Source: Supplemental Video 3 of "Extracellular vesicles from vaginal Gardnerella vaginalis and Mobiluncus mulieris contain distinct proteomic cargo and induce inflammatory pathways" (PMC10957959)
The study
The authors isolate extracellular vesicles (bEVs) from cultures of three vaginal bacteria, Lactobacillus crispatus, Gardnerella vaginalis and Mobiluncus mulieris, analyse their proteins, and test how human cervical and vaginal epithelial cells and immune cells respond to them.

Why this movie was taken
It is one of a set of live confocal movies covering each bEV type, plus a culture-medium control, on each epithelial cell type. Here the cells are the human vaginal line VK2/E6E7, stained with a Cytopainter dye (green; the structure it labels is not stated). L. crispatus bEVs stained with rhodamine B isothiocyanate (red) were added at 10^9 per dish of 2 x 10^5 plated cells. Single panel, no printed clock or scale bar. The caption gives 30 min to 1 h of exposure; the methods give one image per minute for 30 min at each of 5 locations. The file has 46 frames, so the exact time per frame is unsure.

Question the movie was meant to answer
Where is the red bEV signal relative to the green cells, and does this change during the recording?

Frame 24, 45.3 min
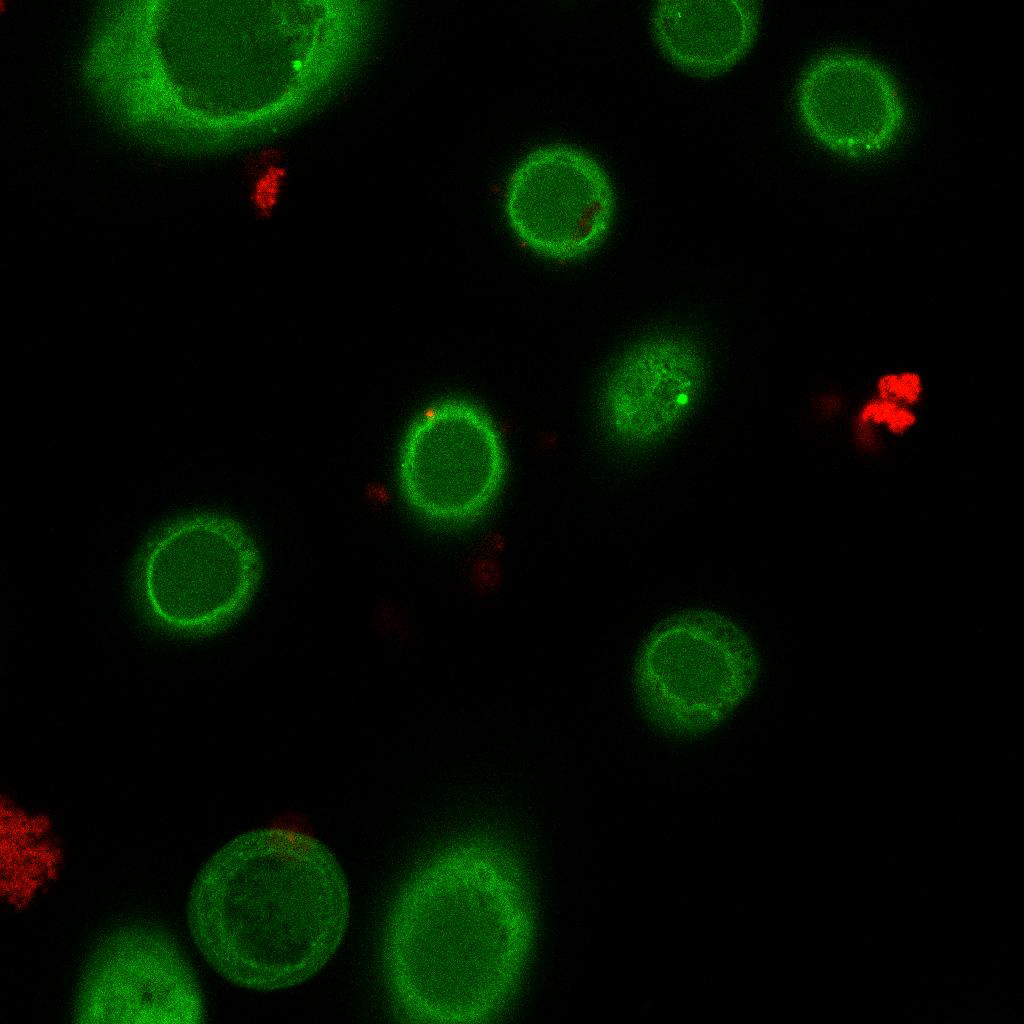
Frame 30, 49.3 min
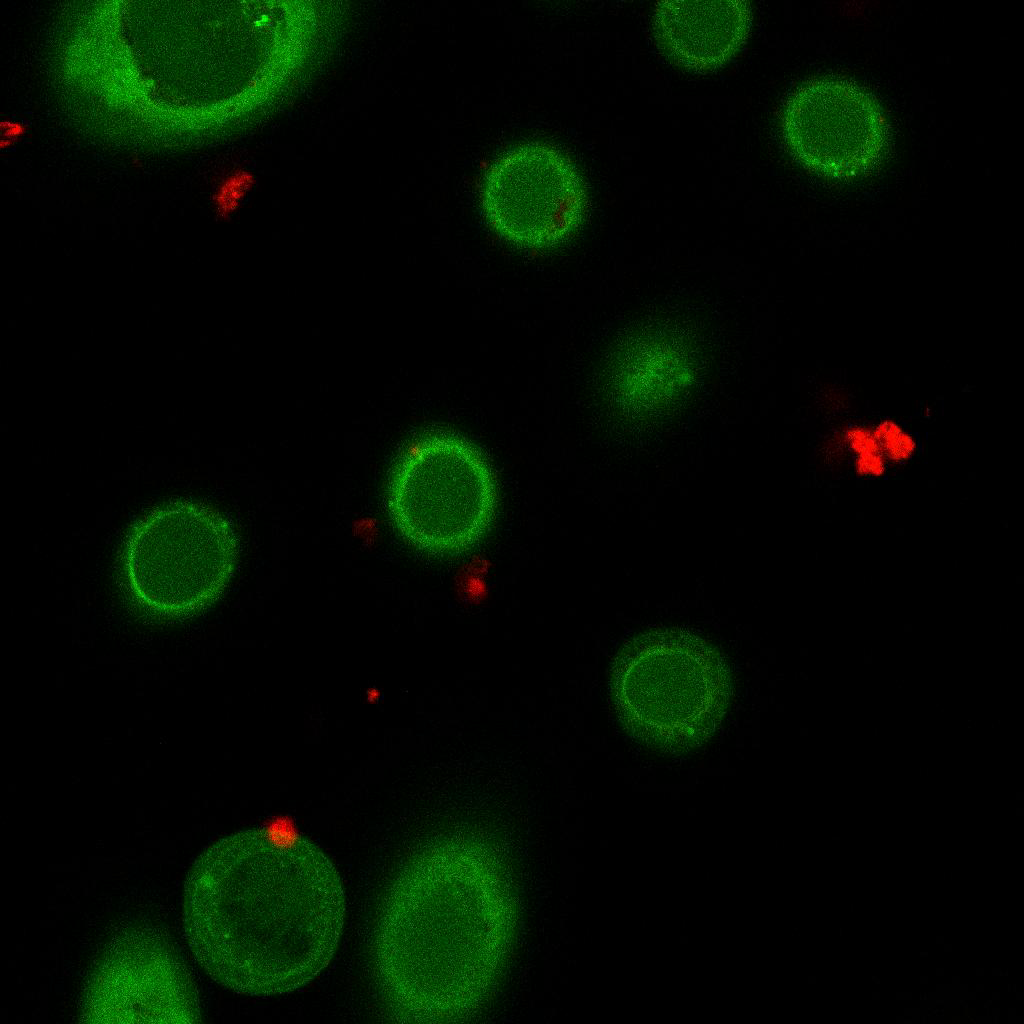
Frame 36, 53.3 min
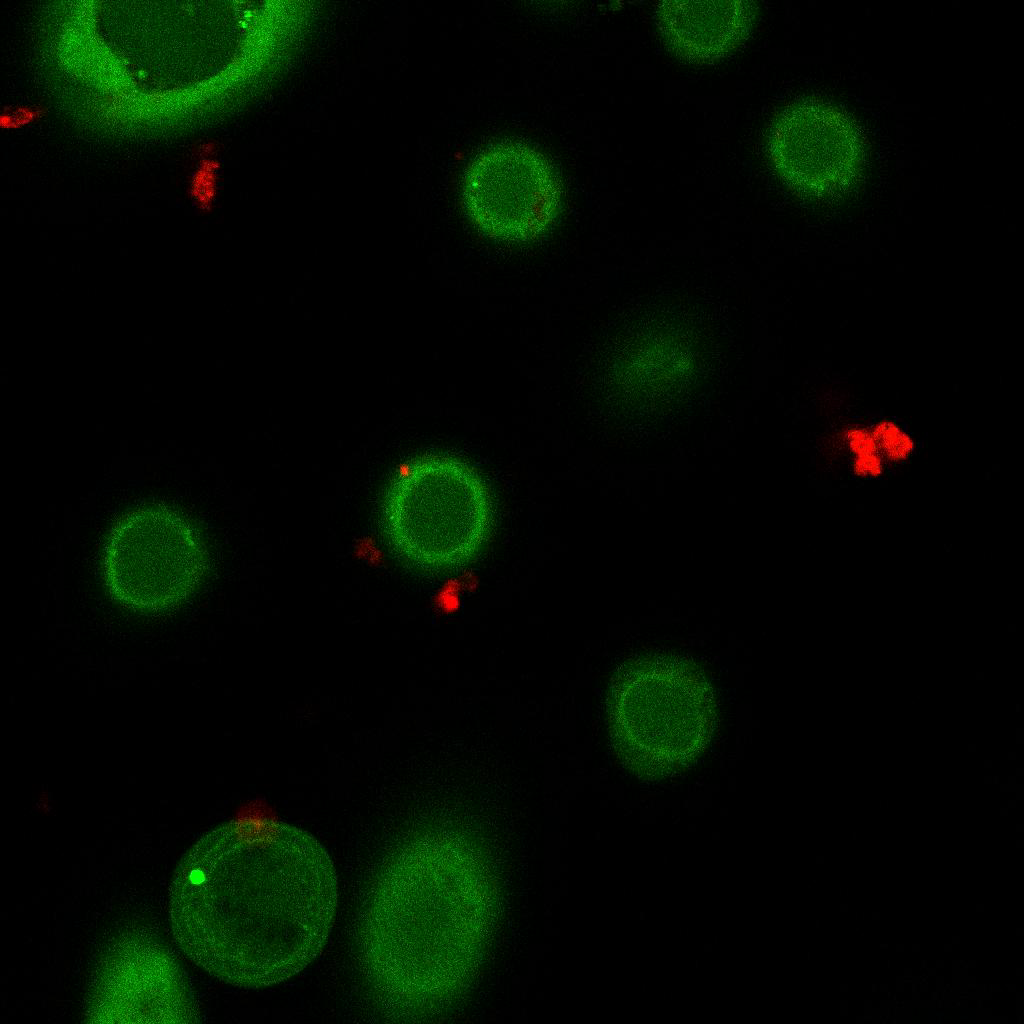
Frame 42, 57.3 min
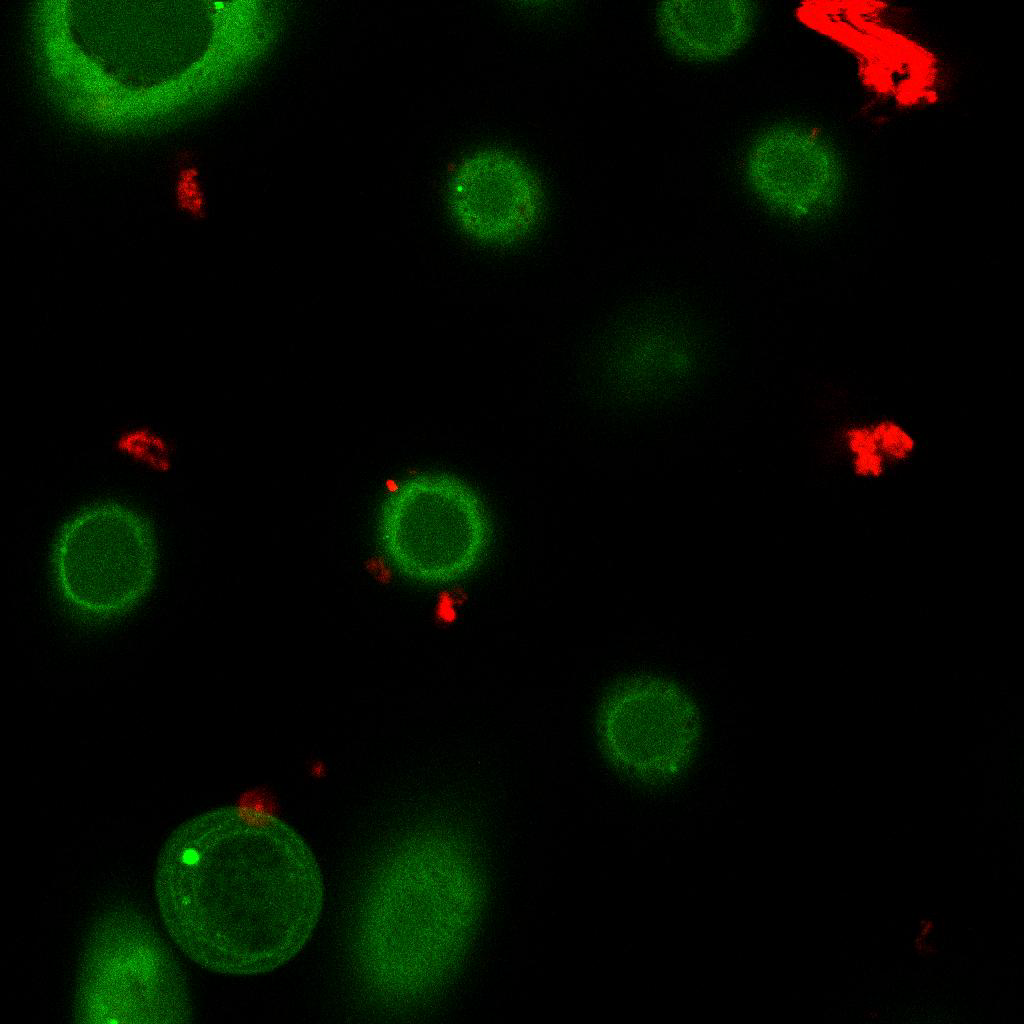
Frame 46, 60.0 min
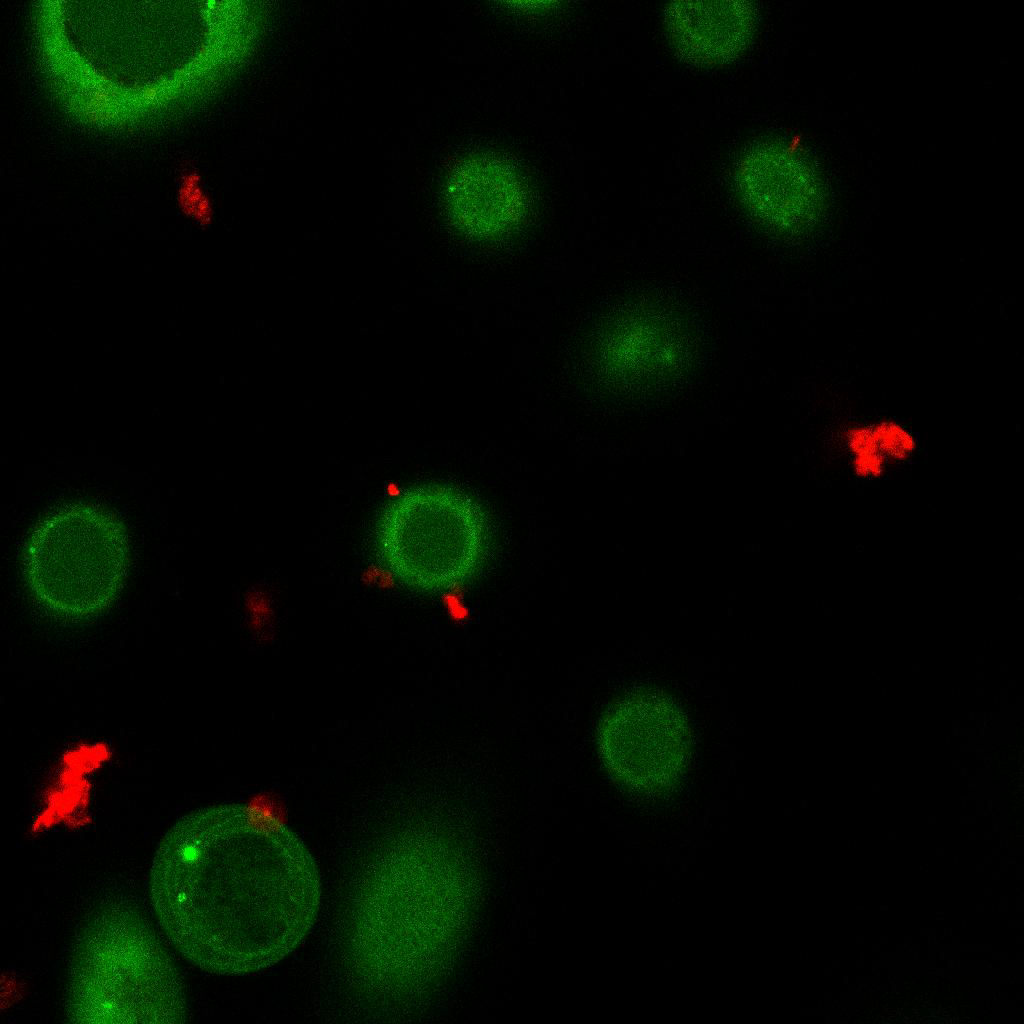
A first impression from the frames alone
A stationary aggregate keeps the same cross-section while cells blur, shrink, enlarge or recover, so shared focal drift may not explain the late cell changes. Seen: from about 48 to 60 min the branched rhodamine aggregate keeps its position, lobed outline and brightness almost unchanged. In the same frames the oval cell fades to a haze and then partly brightens at 60 min, the upper central cell loses its nuclear outline, and the lower-left round cell shows a larger section with sharper rings. Inference: if the aggregate is a fair focus reference, the optical plane was nearly steady and individual cells moved vertically, tilted, rounded or lifted from the dish. This challenges the notes' frequent use of shifting depth as an imaging cause. The main weakness is that a tall aggregate could look constant through some drift.

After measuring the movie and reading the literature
A stuck red clump cannot prove steady focus
A red clump beside the cells keeps almost the same outline for the last 13 minutes while the cells change, but it cannot show that the focus was steady, because nearly all the cells shrink together; only one cell, which re-brightens at the end, clearly changed by itself.

Focus drift cannot be tested directly here, because the movie has one plane and no bead or glass reference. What can be tested is whether the red clump is a good gauge, and whether cells change together.

The clump settles to the right of the oval cell at frame 27 and holds its place, area and mean brightness to the end. The first reader saw this correctly, and also saw correctly that the oval cell fades and partly returns, the upper central cell shrinks towards its cap, and the lower-left round cell shows a larger section. But the clump is not unchanged. Its right lobe dims at the lower edge while its bottom lobe brightens, and its out-of-focus part at left halves. A slow change of depth would do this; settling or uneven bleaching might too.

The cells do not behave as if each went its own way. All 6 fully visible flattened cells shrink in the late frames, and all 6 were shrinking before the clump arrived. In four other movies only 5 of 11 isolated cells shrink over comparable late frames, 2 of 5 in the culture-medium control. If the cells are treated as spherical caps, five of the six need a shift of only 0.3 to 0.6 um, which a clump about 4.5 by 3.6 um across could pass through with its outline kept. That is inference; its depth is unknown. Some measurements go the other way: frame-to-frame area changes mostly correlate weakly, the left cell rises briefly at frames 37-40, and the clump's sideways steps do not follow the cells.

One part of the claim stands, for 1 cell of 10. Between frames 43 and 46 the oval cell's bright level doubles, 47 to 95, a level last seen at frame 33. If a shared shift had been undone, neighbours should have regained what they lost from 33 to 43. Of 7 neighbours that had lost area, 0 regained any (seen). No such rise occurs in the 11 cells of other movies (largest 0.09 against 0.40). So the oval cell most likely moved or changed shape by itself; how and why is untested, and nothing ties it to L. crispatus vesicles.

No other opened movie has a similar fixed clump. The paper's text says nothing of focus or height in these movies, and Supplemental Fig. 2 prints only the first frame. Axial drift is a well-known hazard. The claim that focus was steady is not established.

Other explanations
1. Steady focus, all changes separate cell movements (first reader). About 25%. For: outline held, oval reverses, left cell rises briefly, weak frame-to-frame correlations. Against: 6 of 6 shrink here against mixed signs elsewhere, trend predates the clump, clump changes inside.
2. One shared shift explains every cell. About 3%. Against: the oval reversal with 0 of 7 neighbours following. Tilt of the dish is unlikely, since cells on several sides of the oval do not reverse, but was not modelled.
3. Bleaching or dimming as main cause. About 7%. In-mask brightness falls 87 to 59 over the movie. Against: relative threshold still shows shrinkage in 5 of 5; round cell grows by edge fit; oval recovers.
4. An effect of L. crispatus vesicles. No evidence. Reversal is one cell; no matched test was possible; control cells also change section by up to 9%.

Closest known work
Nearest opened: PMC10022679 (passages), Fast4DReg. It says imaging is often prone to drift from thermal expansion or sample movement, rarely entirely eliminated, and corrects axial drift from 3D stacks. Same: separating axial drift from biology. Differs: needs stacks. Left as new: only that here one cell can be separated from shared drift by comparing neighbours in a single plane.
PMC11355451 (passages opened): lateral jitter from multi-position stage moves; focus drift prevented by refocusing. Differs: no axial reference.
PMC5943362 (search opening only): automated focus control.
PMC10957959 (source paper, passages opened): reports uptake, not height.
My searches found no paper on height changes of VK2 cells with these vesicles.

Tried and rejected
Clump as rigid dish marker: its sideways steps do not follow the median cell step (r 0.20, p 0.41); this neither fixes it to the dish nor proves it loose. Frame-to-frame area correlations: 0.59 to -0.32, not decisive. First segmentation of the lower-left round cell merged it with its neighbour, so its area is not used and an edge fit is. Relative-threshold area of the oval rejected because haze sets the threshold. Automatic cell tracking kept no cell in movie 6, so that movie does not count for cells. Whole-field green area in other movies mixes cells leaving the field with real change; replaced by per-cell counts.

